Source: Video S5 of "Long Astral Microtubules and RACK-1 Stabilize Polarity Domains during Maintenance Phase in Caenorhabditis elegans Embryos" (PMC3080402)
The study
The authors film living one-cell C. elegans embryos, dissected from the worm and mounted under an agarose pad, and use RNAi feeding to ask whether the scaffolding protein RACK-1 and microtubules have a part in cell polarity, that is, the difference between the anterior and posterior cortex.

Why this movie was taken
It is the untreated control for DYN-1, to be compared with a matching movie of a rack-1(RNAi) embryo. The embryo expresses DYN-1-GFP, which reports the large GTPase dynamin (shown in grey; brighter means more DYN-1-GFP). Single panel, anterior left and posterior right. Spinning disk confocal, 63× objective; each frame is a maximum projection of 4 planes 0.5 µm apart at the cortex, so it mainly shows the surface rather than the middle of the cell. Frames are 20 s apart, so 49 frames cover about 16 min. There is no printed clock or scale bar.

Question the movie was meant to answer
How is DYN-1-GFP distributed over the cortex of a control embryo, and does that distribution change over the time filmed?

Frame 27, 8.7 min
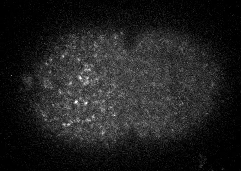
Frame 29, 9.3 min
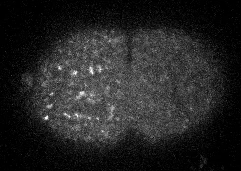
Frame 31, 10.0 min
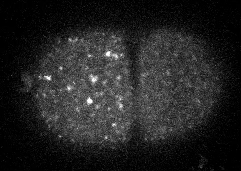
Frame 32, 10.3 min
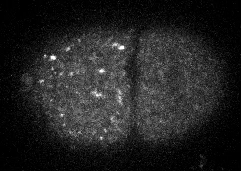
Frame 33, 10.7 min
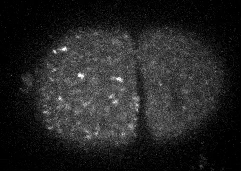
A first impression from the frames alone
Dynamin foci line up lengthwise in the anterior field but across the cell next to the furrow. Seen: at 8.7 to 9.3 min foci form slightly oblique rows along the long axis in the mid-anterior cortex. At 9.3 min a patch nearer the furrow is stretched across the cell. Near the furrow, a ragged group at 10.0 min is a short row parallel to the groove at 10.3 min and sits on the lip at 10.7 min. The short lengthwise clusters at 0.0 min may be an earlier example. Known from other work: flow that compresses the cortex aligns actin around the equator during cytokinesis, and lengthwise fibres are described in compressed rotating embryos. Inference: the dynamin pattern may read out two cortical stress zones, with endocytic sites sitting on actin bundles or in lengthwise pleats that form as the equator narrows. The notes mention the rows, but not the right-angle change in alignment with distance from the furrow.

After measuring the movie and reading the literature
Dynamin spots briefly form lengthwise rows during cleavage
In one dividing worm egg, dynamin spots on the front half line up in rows along the long axis for about a minute while the surface slides sideways and back towards the furrow; the supposed crosswise zone beside the furrow comes down to a single patch.

The claimed right-angle switch fails as a zone, while the lengthwise rows are real in this one control embryo.

Beside the furrow, five crosswise sightings in frames 29-33 are one patch seen once per frame, and its identity from frame 32 to 33 is uncertain. Four other elongated objects at 11 to 23 pixels, in frames 30-33, lie lengthwise. Replacing the patch removes the crosswise signal. The strip as a whole is only suggestively crosswise.

Further forward, bright foci gather into two or three slightly tilted rows as the furrow cuts in. Texture measurement gives lengthwise order of 2.7, 5.8, 4.6 and 4.4 standard deviations in frames 27-30, and none in frame 31. This holds in all 12 window and clipping settings. When each frame's own clusters are kept whole but scattered at random, frames 27-30 remain exceptional (p 0.008 or less) and frame 31 does not. Placement in rows, rather than cluster shape, therefore carries the effect: individual clusters are not clearly aligned, 7 of 16 lying within 30 degrees. A peak-pair test was only borderline, and a row-count test failed its control and was dropped. Frame 1, at pseudocleavage, also scores, so the order is not unique to cytokinesis.

The anterior surface moves as well, by about 36 pixels across the cell and 23 toward the furrow between frames 26 and 32, well above a mismatched-frame null. The posterior has too few foci to say whether it rotates. Similar rotation, together with lengthwise cortical fibres, is described in compressed zygotes. Foci following such fibres is the simplest account, but it is inference: no actin, myosin or membrane marker was imaged, compression was not measured, and motion outlasts the rows. Membrane pleats and chance placement of a few long-lived clusters remain possible, since neighbouring frames are not independent. Smear does occur in frame 25, but crosswise and in that frame only.

The one other dynamin movie, a rack-1(RNAi) embryo, shows no such rows, and neither PAR-6 movie shows a sustained rise. A second control dynamin embryo is not available.

The paper reports anterior enrichment and clumping, not rows, and Figure 3 omits the row frames. Crosswise actin at the equator is published. What is left as new is small: dynamin foci, in one embryo, briefly arranged like the lengthwise pattern known for myosin.

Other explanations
1. Lengthwise membrane pleats gather foci or brighten membrane (about 15%). For: narrow, nearly parallel rows during ingression. Against: no fold visible. Untested, needs a membrane dye.
2. Chance placement of a few long-lived clusters carried across three or four frames (about 15%). For: frames are not independent, one embryo, frame 1 also scores. Against: scattering the clusters gives p 0.002-0.008 in each of frames 27-30, though these are not four independent events.
3. Motion smear or Z-projection artefact (about 5%). Frame 25 is smeared crosswise (y autocorrelation at lag 4 is 0.21 against about 0), so it occurs in this movie; but frames 28-30 show separate spots and a crosswise patch together.
4. The first reader's two stress zones at right angles (about 5%). For: circumferential filament alignment at the equator is published (PMC5117871); S6 has crosswise clumps by its furrow. Against: 4 lengthwise versus 5 crosswise sightings beside the furrow, the 5 being one patch; signal lost on removing it.

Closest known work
Nearest: PMC6803361 (opened, passages). Same: zygote cytokinesis, rotational flow under compression, longitudinally aligned fibres, linear NMY-2 joining foci. Differs: NMY-2, actin and RhoA reporters; no dynamin or endocytosis in the passages read. Left as new: only that dynamin foci form such rows, in one embryo.
PMC5117871 (opened, passages): flow compression aligns filaments around the equator; actin, not dynamin; no lengthwise rows of foci found.
PMC3335856 (opened, passages): PAR-6 puncta with clathrin, dynamin and actin at the zygote cortex; no rows during cytokinesis in passages read.
PMC4269833 (abstract opening only): chiral counter-rotating cortical flow in the zygote.
PMC7546906 (abstract opening only): myosin and plastin align ring F-actin bundles.
The earlier dynamin polarity paper (ref. 16) was not found in the open collection and may hold similar images.

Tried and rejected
Pair orientation of detected peaks: borderline (p 0.067 and 0.050 in frames 27-28), not significant in frames 29-30 (p 0.29, 0.26). Row-count statistic: failed its injected-row control (p 0.37), so dropped. First motion search had too small a range, repeated wider; step 32->33 remains ambiguous. Object angles alone: 7 of 16 lengthwise in frames 28-30, no clear excess. S6: mid-anterior flat around cytokinesis; near-furrow strip negative at frames 34 and 39-45 (-0.2 to -0.35), but that embryo has large clumps and a deformed furrow. S1 and S2: no sustained positive rise; isolated S2 values up to 0.15.

